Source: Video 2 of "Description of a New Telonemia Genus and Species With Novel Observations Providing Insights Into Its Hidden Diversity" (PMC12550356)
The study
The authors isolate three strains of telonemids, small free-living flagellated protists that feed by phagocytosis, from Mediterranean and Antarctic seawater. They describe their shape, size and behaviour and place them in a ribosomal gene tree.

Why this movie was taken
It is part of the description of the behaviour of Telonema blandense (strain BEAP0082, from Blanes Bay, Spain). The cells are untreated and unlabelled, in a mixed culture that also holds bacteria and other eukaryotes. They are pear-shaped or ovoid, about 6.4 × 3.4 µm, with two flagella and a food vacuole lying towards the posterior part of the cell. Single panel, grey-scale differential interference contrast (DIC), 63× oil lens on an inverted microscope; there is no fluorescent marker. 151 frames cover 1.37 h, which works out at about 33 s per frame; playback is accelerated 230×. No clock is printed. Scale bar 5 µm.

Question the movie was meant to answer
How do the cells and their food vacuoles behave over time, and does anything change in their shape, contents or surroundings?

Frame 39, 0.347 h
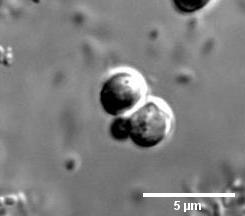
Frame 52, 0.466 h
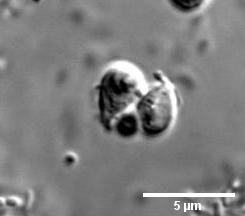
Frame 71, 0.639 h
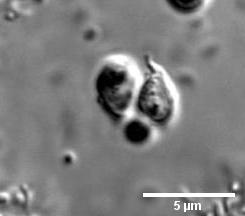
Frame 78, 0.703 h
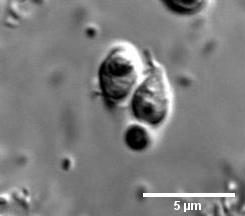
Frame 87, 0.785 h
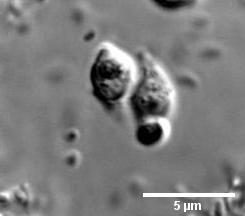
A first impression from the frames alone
A dense food-vacuole-like sphere bulges out of a new daughter, stays outside its outline for over half an hour, then is housed inside again. Seen: a dense body at the lower daughter's edge bulges by 0.228-0.311 h and is a nearly separate sphere about 1.1 µm wide by 0.347 h. At times a clear gap separates it from the cell (0.658-0.703 h). It sits flattened under the posterior at 0.740-0.859 h, lies within one continuous outline at 0.886 h, and has a complete cytoplasmic rim at 0.950 h. It then stays posterior and inside through many rolls to 1.370 h. Those rolls act as repeated views from different sides, so simple overlap in projection is a poor explanation for the late position. Established: phagotrophs usually egest residue for good, and related telonemids have a stiff corset that is open ventrally and posteriorly (PMC8924772). Inference: either a membrane-covered vacuole herniated through a soft cortical patch and was drawn back, or it was released and taken up again. The background says only that the vacuole lies posteriorly, so either outcome would be unexpected.

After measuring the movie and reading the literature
Dividing telonemid pushes out vacuole, then takes it back
In the one filmed division, a large vacuole of one daughter of a tiny marine predator sticks out beside the cell for about half an hour and then appears inside it again; the source paper already describes and pictures this same event.

First, the limits. This is one division, one daughter of two, in one focal plane without a membrane label. The tests that would settle identity and release, 3D stacks, a membrane marker and faster frames, cannot be run on this file.

The observation holds. As the cell furrows, a dense body at the flank of the lower half bulges and by frames 38-39 is a near-complete sphere beside that daughter. It stays outside or at the daughter's edge until frame 97, about 33 minutes, overlapping it at about frames 42-47 and 55-64. The sphere is 24 pixels wide, 1.32 µm by the movie's bar. Between frames 97 and 98 daughter and sphere turn together; then one sphere lies inside the outline, and in none of the 54 later frames does it project outside, although in some it is only an indistinct dark mass.

Some measurements do not help. The bright gap is absent at frames 44 and 50, and a bright rim persists when the sphere is inside, so brightness alone does not show separation. The fitted radius is 14 pixels outside and 11-12 inside. The sphere's rim sharpens before the return, so its height changed.

That the outer and inner spheres are the same vacuole is therefore an inference, the most economical one, at about 75%. Whether it was released and re-engulfed or kept a cover of membrane cannot be decided. I lean to a cover, because the sphere never drifts away and no feeding act is seen, but no tether is visible. The open corset of related Arpakorses offers a route, not a test. The cause is untested, and stress cannot be excluded.

The other two movies give no clear repeat. Well-framed cells in Video S1 keep their vacuoles inside, but they are not dividing; one edge-cut cell forms an unresolved bulge. Video S3 shows no division.

The source paper already reports this: T. blandense cells with a prominent vacuole seem to eject it and later reabsorb it during division. It titles Video S2 'Vacuole ejection', lists the trait in its table and diagnosis, and shows this very cell in Figure 4h-m. The authors state it was unreported in Telonemia; my searches found no earlier case. What is left is the duration and the tether question.

A side finding: the 5 µm bars in the movie and Figure 4h-j disagree about 1.5-fold on my reading, so sizes from this movie need care. The score is low because the finding is real but already published with this movie.

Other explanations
1. Projection only (always inside, tilted out of plane): about 8%. Against: sphere wholly outside the outline in frames 66-79. For: sphere focus changes at 84-97 and the daughter looks blurred at 87-97.
2. Late sphere stuck on the surface, or a different body: about 12%. Against: 0 of 54 later frames show it projecting out. For: entry unseen; smaller fitted radius inside.
3. Foreign sphere or prey adhered and eaten: about 4%. A free sphere of similar size passes at frames 72-73, but the tracked body was already there and grew from the cell.
4. Extrusive-organelle discharge (paper's alternative): about 1%; unlikely for one returning body.
5. Stress or flattening of a dividing cell as the cause: cannot be excluded with one division and no control; changes meaning, not the observation.

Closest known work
PMC12550356 (opened): same event, same movie, same reading. Left over: only duration, re-entry within one frame interval, and the tethered-versus-released question.
PMC8924772 (opened): other Telonemia have large posterior food vacuoles; in T. papanine one of several may pass to a daughter at division; in Arpakorses the corset is open ventrally and at both ends. No ejection or return in the passages read.
PMC11358034 (opened): a vampyrellid expels empty algal walls by exocytosis; one-way.
Other searches: no title or abstract described a vacuole put out and taken back; hits not opened.

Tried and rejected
First tracker drifted to the upper daughter; its numbers were discarded. Seeded disk fit is poor where cell and sphere overlap (e.g. 47, 56-60, 98-100); only frames 66-90 used for size. Automatic outlining of the late cell was unstable, so late position was scored by eye in all 54 frames. The focus test was inconclusive on projection. The S1 free sphere, frames about 90-120, is on a rough reading over 3 µm wide, larger than reported vacuoles; not counted. The S1 edge cell was rechecked and not counted.

